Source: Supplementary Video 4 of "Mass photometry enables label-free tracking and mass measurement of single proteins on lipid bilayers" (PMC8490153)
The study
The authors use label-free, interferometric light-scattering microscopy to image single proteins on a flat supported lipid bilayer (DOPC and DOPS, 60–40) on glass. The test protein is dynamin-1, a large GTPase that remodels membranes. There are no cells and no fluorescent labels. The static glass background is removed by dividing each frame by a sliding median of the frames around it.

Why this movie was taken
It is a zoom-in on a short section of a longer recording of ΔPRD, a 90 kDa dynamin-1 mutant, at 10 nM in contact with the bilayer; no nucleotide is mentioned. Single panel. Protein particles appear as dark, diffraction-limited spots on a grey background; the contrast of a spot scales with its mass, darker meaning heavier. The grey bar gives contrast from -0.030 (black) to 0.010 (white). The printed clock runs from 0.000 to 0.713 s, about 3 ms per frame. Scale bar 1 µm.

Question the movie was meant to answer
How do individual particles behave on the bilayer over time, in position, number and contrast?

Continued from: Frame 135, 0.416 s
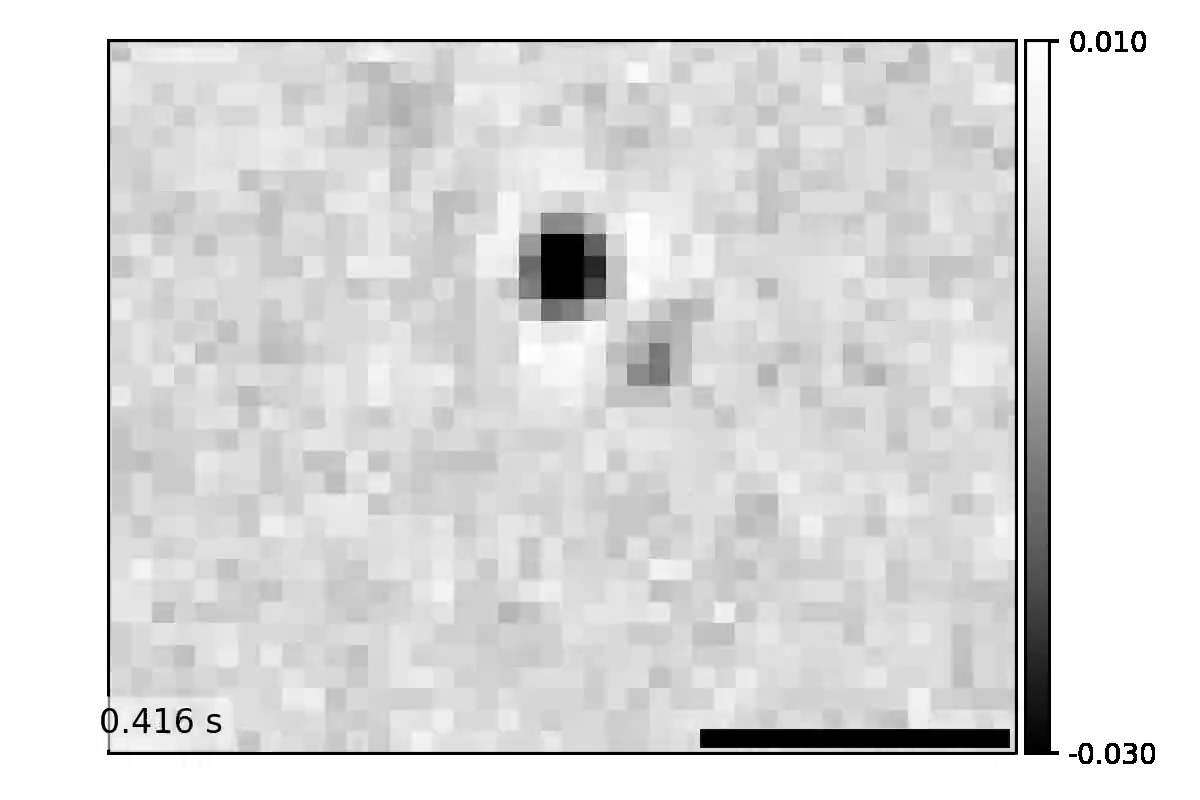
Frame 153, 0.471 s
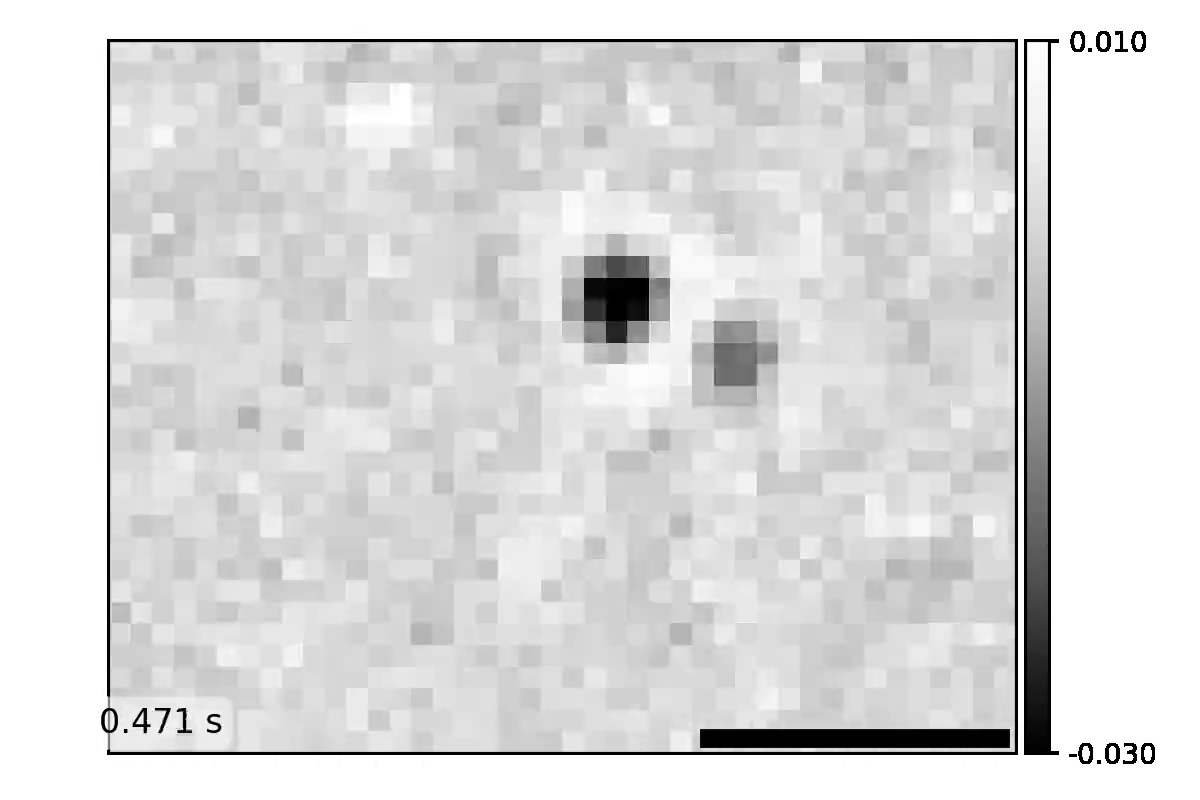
The ΔPRD oligomer and its lighter companion stay close but unjoined. Their gap holds at about 0.4–0.5 µm for 55 ms while the lighter one drifts beneath the oligomer and then swings back to the side it came from. A protein bridge is unlikely, because even an oligomer spans only tens of nanometres, so chance diffusion probably keeps them near each other. The oligomer's core remains at the dark limit, so the bond has now lasted about 140 ms. It moves at about 0.2 µm²/s against 0.4–0.6 for the lighter particle, which again fits greater drag on the heavier complex.

The lighter particle darkens again to about -0.015, which argues that its earlier paling was optical interference or noise rather than subunit loss.

Near the upper edge, the site that held protein earlier is occupied again: a particle shows in most frames from 0.418 to 0.440 s, at 0.428 s at least as dark as the companion, hardly moves, and returns briefly near 0.459 s. A bright patch then marks the same place at 0.468–0.471 s, which could be the median's imprint of a particle that lingered and then left. Lipid contacts or a bilayer defect may hold dynamin there, though a fixed flaw on the glass is not excluded.

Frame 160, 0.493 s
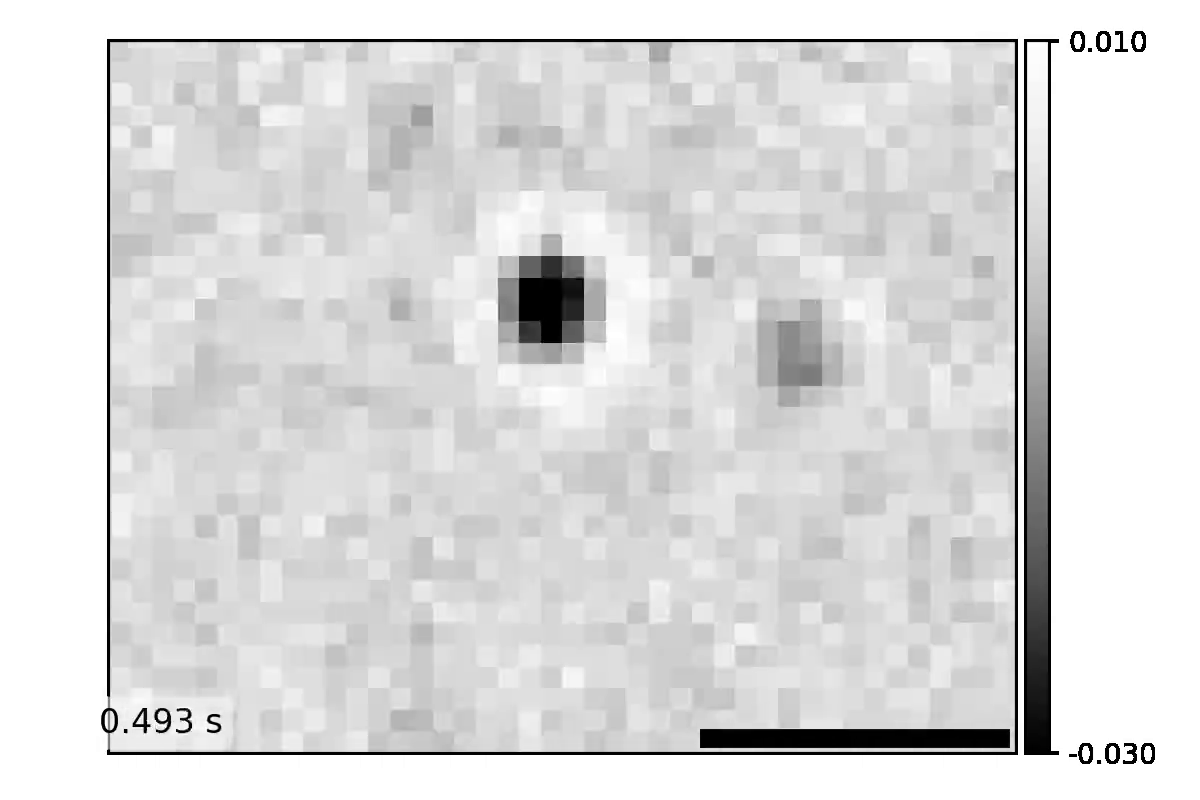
The oligomer and its lighter ΔPRD companion drift apart, so nothing was holding them together. Their gap opens from about 0.43 to 0.8 µm in 22 ms, mostly by small steps in opposite directions, which supports chance proximity over a tether. The oligomer remains compact with its core at the dark limit, now about 165 ms after the apparent merger. Both particles move roughly 0.2 µm net, so this interval gives no support for mass-dependent drag. Membrane drag may depend only weakly on size, or too few steps are available to show a difference.

Near the upper edge, a light particle appears at 0.484 s, within about 0.1 µm of the earlier bright patch, stays close by until 0.490 s and is barely above noise by 0.493 s. Its return to that spot strengthens the idea of a site where dynamin lingers or rebinds, perhaps a bilayer defect. Its fading could mean unbinding, or subtraction of a particle held still.

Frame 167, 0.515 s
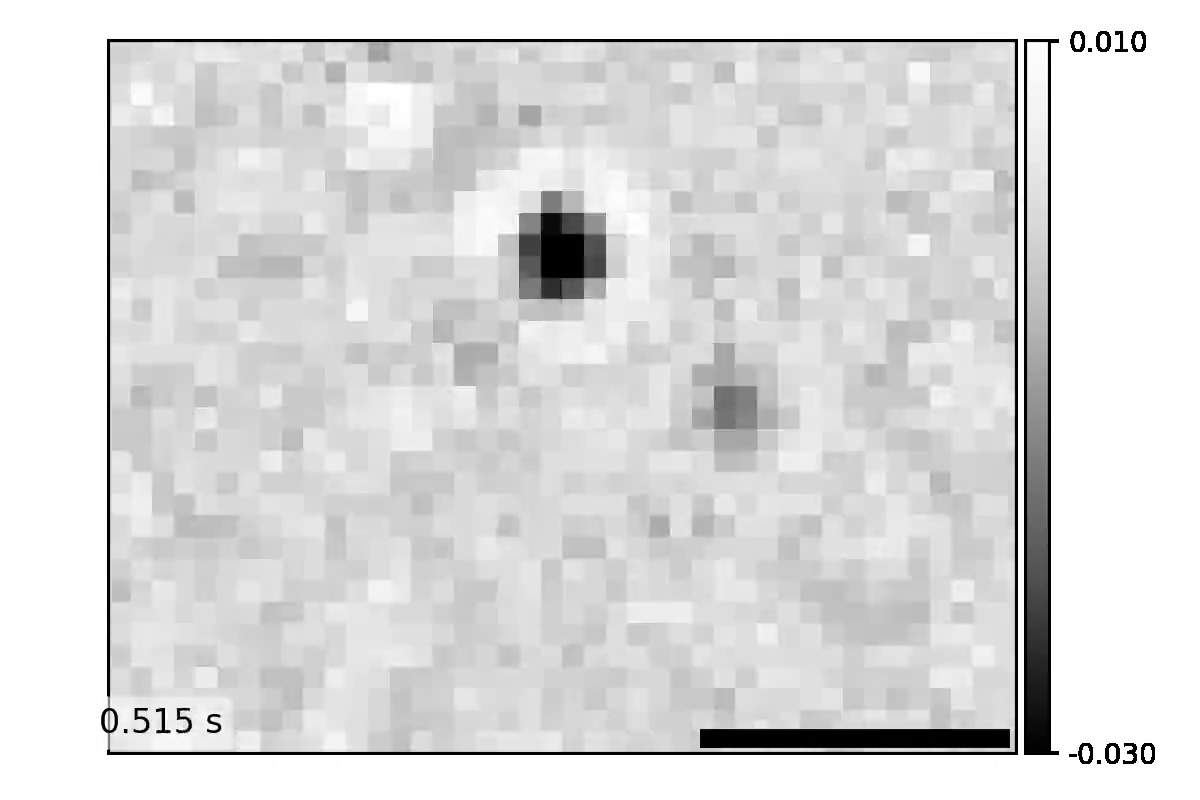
The oligomer and its lighter ΔPRD companion stop separating and drift back together, still unjoined. Their gap peaks near 0.9 µm at about 0.496–0.499 s, then falls to roughly 0.75 µm, too wide to test recruitment. This reversal fits two independent random walks. The oligomer keeps its compact spot and dark-limit core, now about 185 ms after the apparent merger. It moves about 0.16 µm net against 0.28 µm for the companion, whose largest sampled shift is nearly 0.2 µm in 7 ms. That agrees with greater drag on the heavier complex, but only weakly, since the previous interval showed no difference.

Near the upper edge, a light particle is faint at 0.499 s, clear at 0.502 s and missing by 0.509 s; a bright patch marks almost the same place at 0.515 s. Such a patch arises when surrounding frames are mostly occupied and this one is not. Its recurrence strengthens the case for a sticky site, and makes subtraction of a lingering protein a likelier cause of the earlier fading. One particle hopping locally or repeated rebinding could both explain it.

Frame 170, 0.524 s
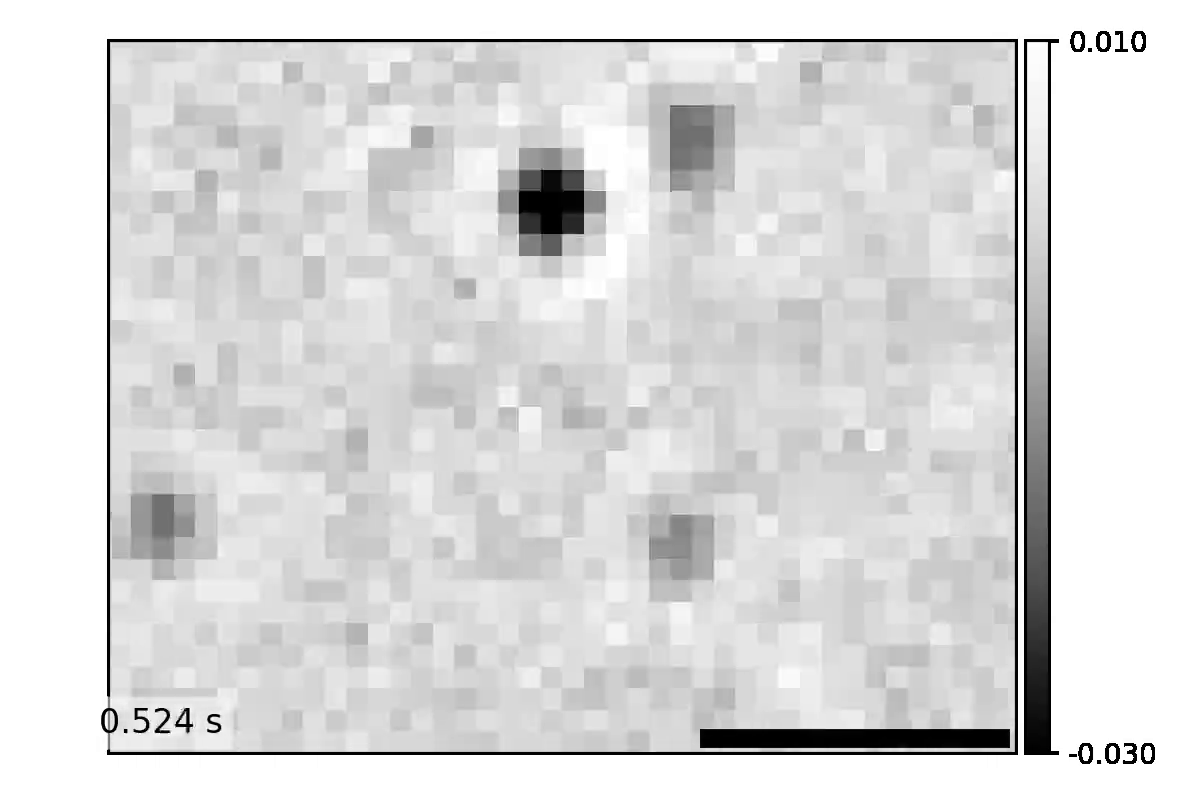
The ΔPRD population grows from two clear particles to four within about 6 ms, and the newcomers stay separate. One appears by 0.518 s beside the oligomer and stays about 0.5 µm away. Landing from solution is probable, since shedding from the oligomer or splitting from the companion would need a jump of at least half a micrometre in 3 ms. The other appears about 0.3 µm inside the far edge, so it could have landed or slid in. Both darken to roughly -0.014, near the lighter companion's usual level, so a similar small assembly may be the common binding unit.

The companion reverses its approach and moves nearly 0.5 µm net, widening its gap to about 1.15 µm. The oligomer, its core still at the dark limit, moves only 0.15 µm, again favouring greater drag on the heavier complex. The companion's paler spot may reflect blur from fast motion rather than lost subunits.

The bright patch at the suspected sticky site is gone by 0.524 s, which could mean reoccupation or a shifting median.

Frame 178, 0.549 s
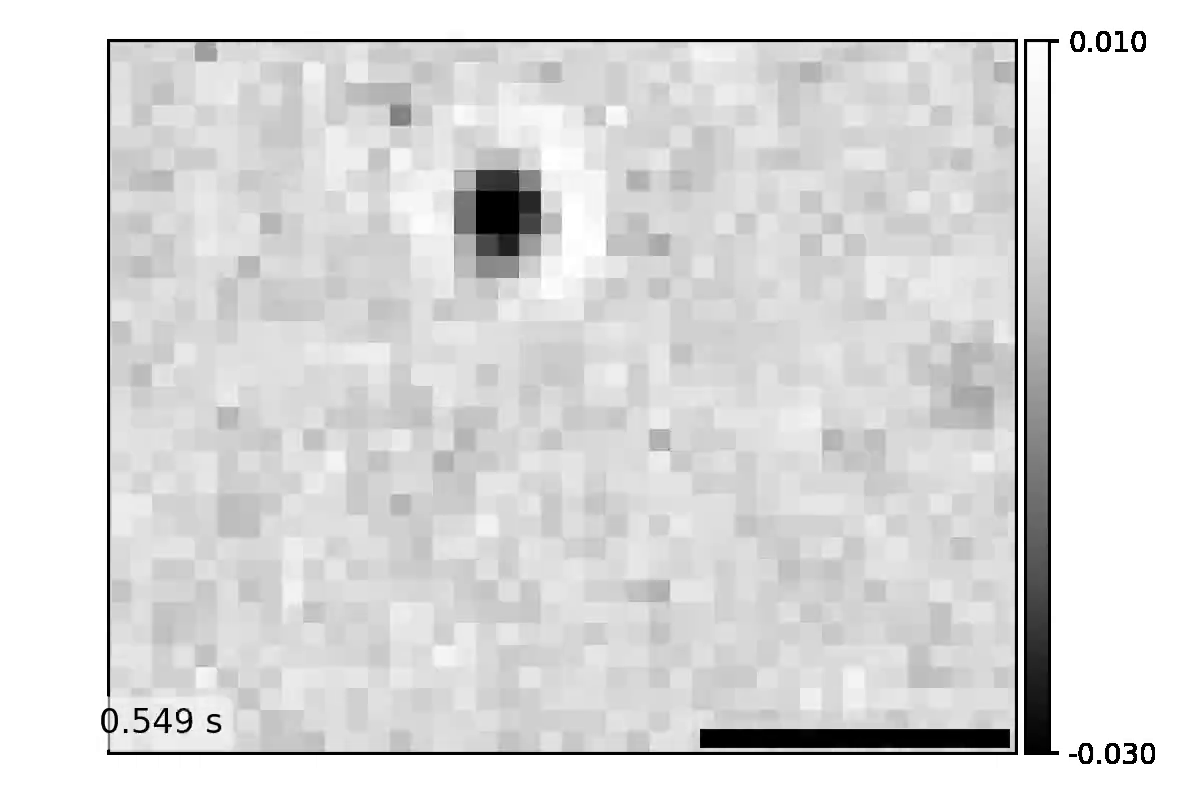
The lighter ΔPRD particles leave or fade while the merged oligomer stays, as expected if more subunits give more lipid contacts and so a longer stay on the membrane. The long-lived companion is clear at 0.524 s and gone by 0.527 s. It was more than 1 µm from the oligomer and well inside the field, so it probably detached rather than merged or slid out; its last paling may have been departure partway through an exposure.

The newcomer beside the oligomer moves toward the upper edge and fades after 0.536 s. The one by the far edge is missing at 0.536 s, visible at 0.540 and 0.546 s, then gone, so it could have rebound or blurred, then left by either route. Another light particle crosses the opposite edge by 0.540 s, pales and lingers faintly; one near the upper edge lasts only a few frames.

The oligomer keeps its dark-limit core about 220 ms after merging and moves only 0.17 µm, so no partner visibly joins it, although clipping could hide a small gain.

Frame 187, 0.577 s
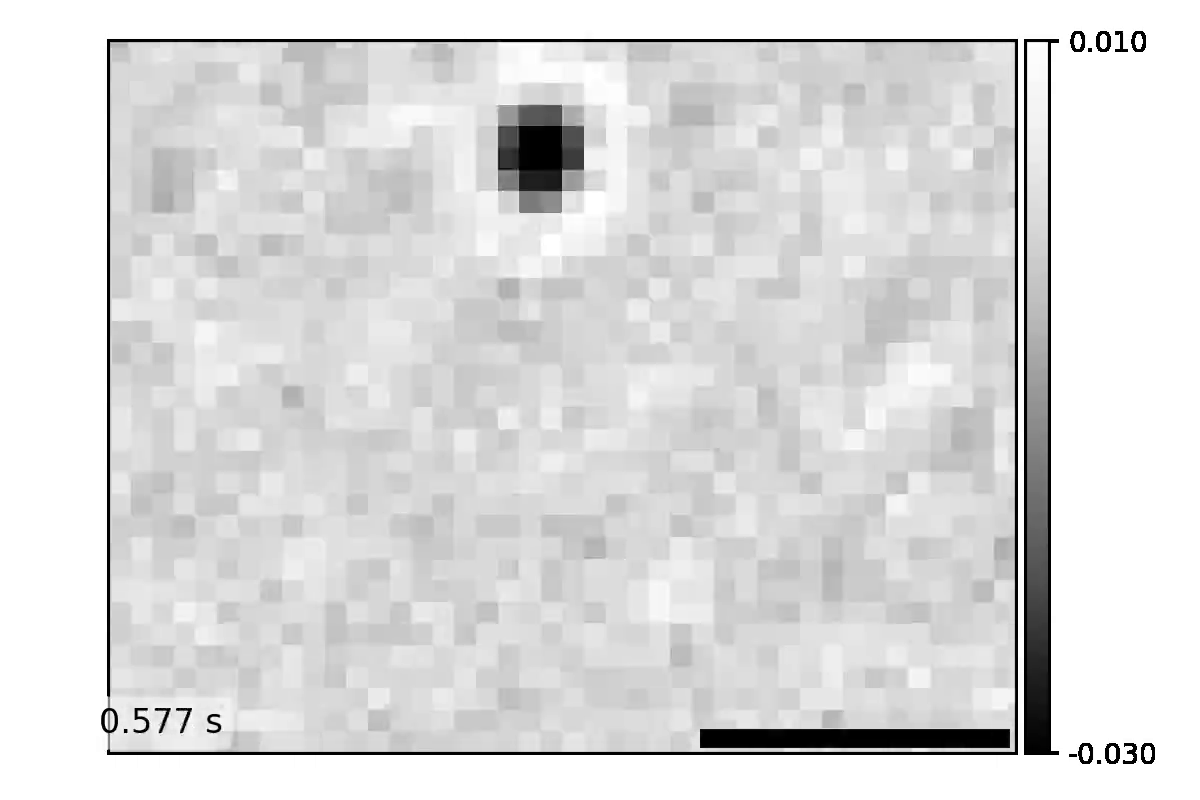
The merged ΔPRD oligomer stays on the bilayer while lighter particles turn over around it, strengthening the idea that more subunits and lipid contacts lengthen its stay. Its compact, dark-limit core has now lasted about 250 ms. It wanders up, back and up again, about 0.23 µm net in 28 ms. These few steps give 0.3–0.5 µm²/s, faster than its average since merging (about 0.2–0.3), so this looks like a lively stretch of one random walk rather than a lasting change in drag.

Near the upper edge, a light particle is clearest at 0.558 s and gone by 0.564 s. It sits at the site that has held protein repeatedly, about 0.45 µm from the oligomer, and the oligomer does not visibly darken, so release or subtraction of held protein is likelier than recruitment. Another, clear at 0.558 s, reaches the side edge by 0.564 s and then disappears, probably by diffusing out.

Near the opposite edge, a faint particle lingers almost in place. A bright streak in that part of the field jumps about 0.4 µm between 0.574 and 0.577 s. The median's imprint of held protein should stay put, so this is more likely something moving fast just above the membrane, where a change in optical phase can turn a scatterer bright.

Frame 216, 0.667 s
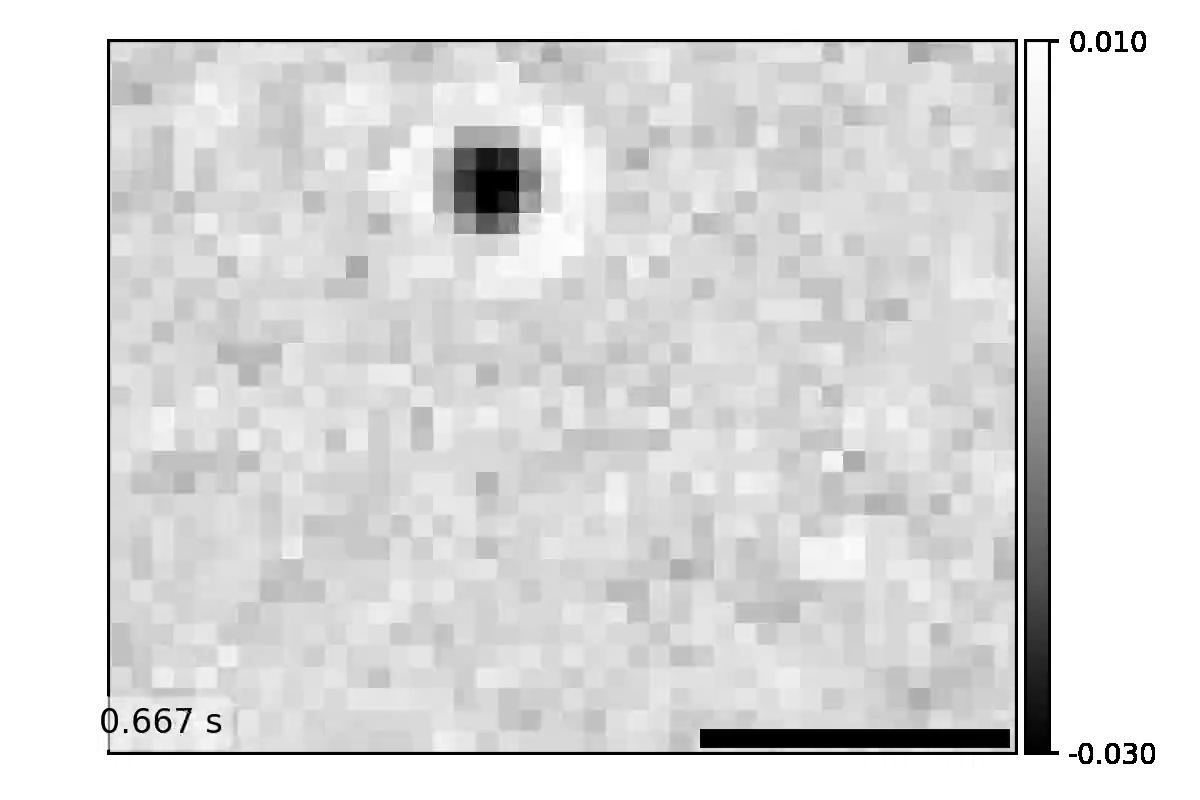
The merged ΔPRD oligomer is the only clear particle left at 0.667 s, about 340 ms after the apparent merger, as expected if many lipid contacts prolong binding. Its core stays compact and at the dark limit; the slightly fewer clipped pixels at the end could reflect background subtraction or noise, so subunit loss cannot be inferred.

It moves only 0.04–0.14 µm per roughly 15 ms, which gives about 0.15–0.2 µm²/s, slower than in the lively stretch before and well below the long-lived lighter particles (0.6–0.8), so extra drag on a heavy complex stays plausible.

Lighter particles come and go, all more than 1 µm from the oligomer. One near a side edge at 0.592 s is gone by 0.608 s, and another, cut off by that edge at 0.636 s, is gone by 0.651 s; either unbinding or sliding out fits.

At the opposite edge, a much stronger scatterer passes between about 0.583 and 0.595 s. It reaches the dark limit at the edge at 0.586 s, with a bright lobe beside it, and the bright part jumps by 0.2 µm or more from frame to frame. A membrane-held protein or its median imprint would stay put, so this is probably a large aggregate or vesicle moving in solution close above the bilayer, which turns dark or bright with its height. It should not be counted as bound ΔPRD.

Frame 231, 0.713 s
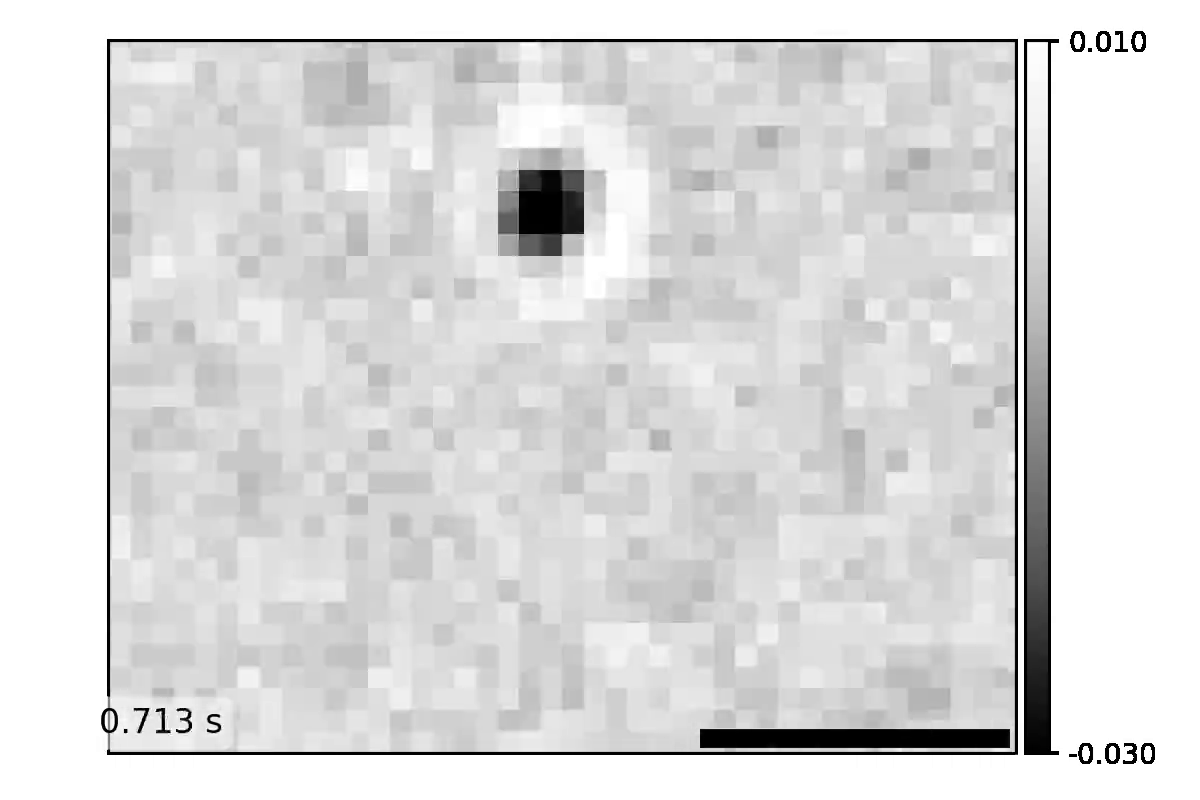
The merged ΔPRD oligomer remains intact to the end of the movie, about 385 ms after the apparent merger, while no lighter particle stays for long. Its core is still at the dark limit, and the clipped area is no longer reduced as at 0.667 s, so that dip probably did not mean subunit loss. It shifts about 0.2 µm by 0.682 s, then stays within roughly 0.05 µm for 30 ms, its quietest stretch since merging. A brief hold by lipid contacts or a defect is probable, though one quiet stretch could still be chance.

It pauses without fading, so the fading of light particles within about 10 ms noted earlier fits unbinding better than subtraction, unless their site was already often occupied. The site near the upper edge is such a place: a faint particle about 0.6 µm from the oligomer flickers there again between 0.660 and 0.707 s and never joins it.

In the lower part of the field, a strong scatterer flashes bright at 0.670–0.673 s, and another, or the same one, crosses at 0.688–0.707 s. It jumps 0.2–0.55 µm per frame and carries bright lobes beside its dark core, which gives roughly 10 µm²/s, far faster than any bound particle here. It is probably an aggregate or vesicle in solution just above the membrane, so it is neither an arrival of bound ΔPRD nor evidence of a second lingering site.

